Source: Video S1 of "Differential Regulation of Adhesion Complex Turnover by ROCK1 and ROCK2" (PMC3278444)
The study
The authors use RNA interference to deplete ROCK1 or ROCK2 in human epidermal keratinocytes, and examine the adhesion complexes through which the cells attach to extracellular matrix, as well as cell migration.

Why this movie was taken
It is the control for a set of three live movies (control, ROCK1 knockdown, ROCK2 knockdown). The cells are HaCaT keratinocytes stably carrying a non-silencing control shRNA (NSC), transiently transfected with mRFP-paxillin. Paxillin is a protein of both small, newly formed and larger, mature adhesion complexes; brighter signal (shown in grey) means more labelled paxillin. Cells were plated on fibronectin-coated glass and imaged after 2 hours of adhesion, with a spinning disk head and 40x objective at 37°C. Single panel. The caption says one frame every 20 s for 20 min; the file has only 40 frames, so the exact timing of this file is uncertain. No clock or scale bar.

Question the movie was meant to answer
How do paxillin-labelled structures in a control keratinocyte behave over time, and where in the cell?

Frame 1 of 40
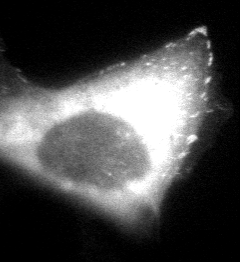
A keratinocyte grips fibronectin through integrins, whose cytoplasmic tails recruit paxillin, a scaffold that links them to signalling kinases and, through partners such as vinculin, to actin. From other work, small adhesions form beneath advancing lamellipodia; many dissolve within minutes, while others enlarge as actomyosin pulls on them, partly under ROCK control. Adhesions must also disassemble for the cell to move on. This control cell, with both ROCKs intact, sets the baseline for where adhesions form, mature and turn over.

Two hours after plating, the cell is already spread and carries adhesions of several sizes. Paxillin is concentrated in short plaques along the margins of one pointed corner, with a bright cap at its tip, and smaller spots lie just inside. Larger, elongated plaques sit farther down the adjoining side, probably older or under more tension. Beyond them a faint, thin veil with fine streaks may be a lamellipodium, though an overlapping neighbour is possible. The opposite margin, below the nucleus, shows no clear plaques, so adhesion looks polarised, but one frame cannot show direction of travel. Most paxillin is a diffuse cytoplasmic pool, lower in the nucleus; its saturated glare beside the nucleus could hide adhesions underneath.

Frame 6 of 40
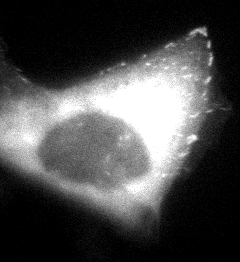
The cell keeps its main anchors in place while remodelling weaker ones locally, so adhesion lifetime differs between sites only a short distance apart. The tip cap and the plaques nearest it hold their positions, and neither that corner nor the nucleus advances, as expected if integrins stay bound to fibronectin under steady actomyosin pull. Partway down the side margin, between the tip plaques and the large anchor, an oblique plaque loses about a fifth of its paxillin signal. Its neighbour nearer the tip barely dims, so bleaching alone cannot explain the loss; probably paxillin is leaving faster than it binds. At the concave margin toward the other end of the cell the opposite happens: a streak along the border brightens by about half, a contact gaining paxillin.

The thin veil beyond the side margin changes from a rounded outline with curled streaks to a more pointed one, with a straight paxillin streak reaching its end. That suggests actin reorganisation and tension along the streak, but does not settle whose lamella it is. A pair of small spots over the nucleus recurs at one site; they may be ventral adhesions, easier to see where the nucleus excludes diffuse paxillin, or cytoplasmic clusters.

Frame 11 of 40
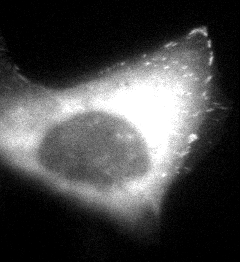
The cell is starting new contacts beneath the thin veil while its corner neither advances nor lets go. The finer streak beside the veil's main one brightens, and by the end of the interval two further faint paxillin contacts have appeared nearer the large side anchor, where nothing was distinct before. They start small and dim, as new adhesions do, although whose lamella they hold is still unsettled. The veil's edge scarcely moves, so contact formation here does not need a strongly protruding margin.

At the concave margin the border streak reaches its brightest early in the interval and then dims by about a quarter, while the separate small contact at its outer end brightens. Gain and loss therefore occur side by side, probably as load shifts between neighbouring contacts, though actin is not labelled. The smallest dots midway along the upper edge fade, and the oblique plaque partway down the side margin keeps losing paxillin. The tip cap, the upper-edge plaque next to it and the large side anchor persist, perhaps because they are stably coupled to contractile actin bundles along the border. The nucleus stays in place, so local remodelling is not producing migration.

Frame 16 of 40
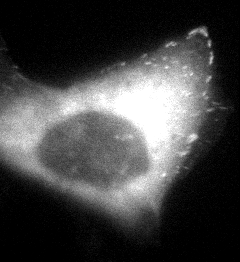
The cell keeps its corner anchored while contacts elsewhere turn over. At the concave margin the border streak fades further over this interval, while the separate small contact at its outer end survives. The streak's earlier brightening was therefore transient rather than lasting maturation. Paxillin is probably leaving that contact as its link to actin or its integrin clustering weakens, although a local focus change could add to the loss.

In the veil, the contacts do the opposite. The main streak strengthens, the finer one beside it persists, and the two faint contacts that appeared nearer the side anchor are still at the same sites. In other cells nascent adhesions that fail to mature typically last little more than a minute (PMC7746844), so these have probably been stabilised, perhaps by coupling to actin running outward through the veil.

The tip cap and the neighbouring edge plaques persist in place, and the large side anchor keeps its paxillin once general bleaching is allowed for. Some small spots inside the corner dim slightly, while a contact on the upper edge becomes more distinct. The nucleus and corner still do not advance, so turnover remains uncoupled from net migration.

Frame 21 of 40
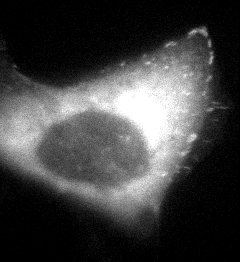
The cell dismantles one border adhesion while holding its neighbours, and still does not advance. The oblique plaque partway down the side margin, which has weakened since the start, keeps its place but by now has lost about half its paxillin beyond general bleaching. The small plaque below it declines more slowly. The two plaques nearer the tip change little over the same stretch of border, which argues against a focus change and suggests that paxillin release is decided adhesion by adhesion, perhaps by how each is loaded. The tip cap and the upper-edge plaques keep their places, and the large side anchor remains. Just inside the corner, some small spots dim while others survive.

In the veil the main streak and its finer neighbour persist, and the two newer contacts nearer the side anchor gain paxillin and become short, outward-pointing streaks. At the lower end of the side margin another fine streak becomes more distinct. Assembly and disassembly are therefore proceeding close together.

Beside the nucleus, the saturated cytoplasmic area shrinks, mostly because the whole cell bleaches. The nuclear outline dents briefly on the side facing the concave margin and then smooths, consistent with cytoplasm shifting around or over an otherwise stationary nucleus.

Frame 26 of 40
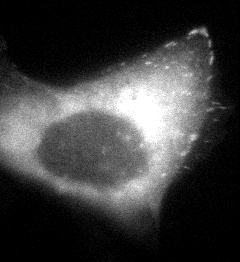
The cell builds up its newer veil contacts while weaker ones decline, still without advancing. The two streaks nearer the side anchor each gain roughly a quarter to a half in paxillin and lengthen outward, and the main streak and its finer neighbour persist, so adhesions that began as faint contacts now endure. The tip cap, the plaques beside it on both margins and the large side anchor keep their places, although individual paxillin molecules probably exchange with the cytoplasm. The oblique plaque farther down the side stays weak.

The outer contact at the concave margin, which had outlasted its neighbouring streak, loses about half its signal, and a small contact midway along the upper edge dims.

Over the nucleus, the pair of spots seen since the start stays at its site, fitting ventral adhesions, though cytoplasmic clusters remain possible. Partway through the interval another compact spot appears at the nuclear rim on the side-anchor flank and stays near it; it could be a contact or a cytoplasmic cluster. The nuclear outline is notched there in the last frame. The saturated pool shrinks at the rate bleaching predicts, and the small dark gaps now visible in it, perhaps vesicles excluding paxillin, could have been hidden by saturation earlier.

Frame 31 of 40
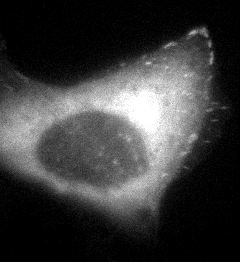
The cell keeps its corner anchored, while the paxillin-rich spot at the nuclear rim behaves unlike any adhesion. It leaves the rim on the side-anchor flank and moves inward over about a fifth of the nucleus's length, more than half of that in a single frame, and then nearly stops. The recurrent pair nearby stays put, so cell drift cannot explain this. If the nucleus is a typical 15–20 µm long, the long step means several micrometres per minute, whereas integrin adhesions in fibroblasts shift about 0.2 µm per minute (PMC8007706). It is therefore probably a cytoplasmic cluster or vesicle-associated paxillin being carried along. A faint spot is present near the starting rim at the end, however, so separate spots lighting up in turn remain possible.

The nearby nuclear margin smooths from notched to rounded, suggesting that cytoplasm is rearranging around or over the nucleus. The tip cap and nearest edge plaques persist, while a small spot inside the corner dims. The large side anchor also stays but loses paxillin beyond general bleaching. In the veil just beside it the two newer streaks hold or gain signal, so neither bleaching nor a simple focus change explains the anchor's decline. The main veil streak looks more broken into separate contacts. The cell still does not advance.

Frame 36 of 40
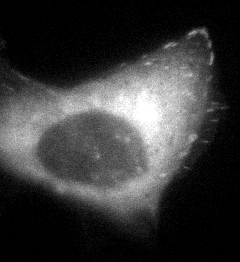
The veil beyond the side margin begins to withdraw while the cell holds its corner. Its faint edge moves back toward the cell body along its middle and lower parts, yet the streaks beneath it stay at their sites and the two newer ones gain paxillin, so the margin is receding over contacts that still grip. In spreading fibroblasts too, new adhesions can be followed by withdrawal of the lamellipodium (PMC2535565); here contractile pull on its actin is a likely cause, though actin is not labelled. The tip cap, the nearest edge plaques and the large side anchor persist.

The mobile paxillin spot over the nucleus moves farther inward in a stop-and-go way. It barely shifts at first, then accelerates and makes its largest step of the interval just before the current frame, covering about a sixth of the nuclear length in total. Pauses followed by runs strengthen the case for a cluster or vesicle carried on the cytoskeleton over an adhesion sliding under steady pull, though the carrier is unlabelled. In the nearby pair, the outer spot stays fixed but the inner one shifts and briefly joins a short row, so only the outer spot clearly behaves like a ventral adhesion.

A fine line with a brighter segment reappears along the concave margin, perhaps a renewed contact or a fold.

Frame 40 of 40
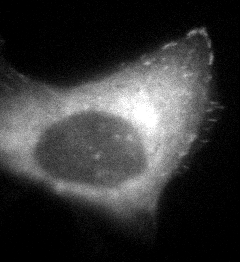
The cell ends the movie still anchored at its corner, while the veil continues to withdraw. Since the recession began its edge has moved back by up to about a tenth of the nucleus's length. The main streak loses its outer end as the edge passes, whereas the two newer streaks nearer the side anchor remain about as bright and long as before and a fainter one between them becomes clearer, so the veil retreats over contacts that hold on. The large side anchor dims again.

The mobile paxillin spot over the nucleus now stays put near the nuclear centre. After its last long step this fits a paused vesicle or cluster, but leaves open that separate ventral contacts lit up in turn. In the pair nearby, both spots vary in clarity yet are present at the end. A small spot at the nuclear rim, on the side-anchor flank, is lost after its first two appearances. At the concave margin the fine line fades, but its brighter segment remains.

As a control, this cell keeps its tip and the plaques nearest it, loses contacts farther down the side and builds others in the veil, without net migration. Actomyosin tension probably helps set which persist. ROCK's part need not be simple: in other cells ROCK inhibition shrinks and dims adhesions yet lengthens their lifetimes (PMC12386929), and this movie alone cannot test it.

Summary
The keratinocyte grips fibronectin through integrins, and paxillin marks where these link to signalling proteins and actin. Over 40 frames (13 min at the stated 20 s interval, about 20 min if the file spans the full recording), it remodels its contacts without advancing. The tip cap and the plaques nearest it last throughout, and the upper-edge plaque slowly gains paxillin and lengthens. Farther down the side margin, adhesions disassemble: an oblique plaque falls to half its paxillin by about frame 21 (7 min at 20 s) and to a third by the end, a smaller one below it follows, and the large side anchor ends near half. Meanwhile new contacts appear beneath the thin veil around frames 7–12 and most strengthen into short, parallel, outward-pointing streaks. From about frame 28 the veil's edge withdraws over them. At the concave margin a streak brightens by frame 7, fades by frame 16 and partly returns by frame 36; the contact at its outer end is lost by about frame 28.

Diffuse paxillin dims by about a quarter, which is mostly bleaching and explains most of the shrinkage of the saturated pool. The losses and gains above are relative to that decline.

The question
The movie answers this largely for one cell. Paxillin structures last longest at the pointed corner, where they keep their positions and most of their signal. Large plaques farther down the side also stay in place, but lose paxillin over minutes. New contacts form mainly in the veil and, once established, mostly persist and grow. Small contacts inside the corner and at the concave margin are mixed: some fade, some survive, one brightens twice. Birth and growth are therefore visible, and so is disassembly, but no single adhesion is followed through its whole life. Diffuse signal, uncertain timing and a single cell prevent reliable rates, and ROCK's role needs the knockdown movies.

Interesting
1. Side-margin plaques lose paxillin while veil contacts only a short distance outward gain it (frames 11–40). Opposite changes so close together are not explained by bleaching or a simple focus change. Adhesive load may be passing from old plaques to new ones, or the veil may belong to a neighbour and be unrelated. I am confident of the pattern, less so of the cause. A membrane marker restricted to one cell, labelled actin and traction force microscopy would separate these.

2. Adhesions are oriented differently by site: plaques near the tip lie along the border, while veil streaks point outward and stay put as the veil's edge retreats (frames 28–40). Border bundles may pull the former and radial fibres the latter. Confidence is high for the orientation, moderate for the retreat, which follows a faint edge. Labelled actin with interference reflection imaging would test it.

3. A paxillin spot crosses part of the nuclear region in runs and pauses (frames 28–36), then stops, while a nearby spot stays put. Its longest steps are far faster than adhesions slide in other cells, so it may be a transported cluster or vesicle, with moderate confidence; contacts lighting up in turn could look similar. TIRF would show whether it touches the glass, and brief nocodazole whether it needs microtubules.

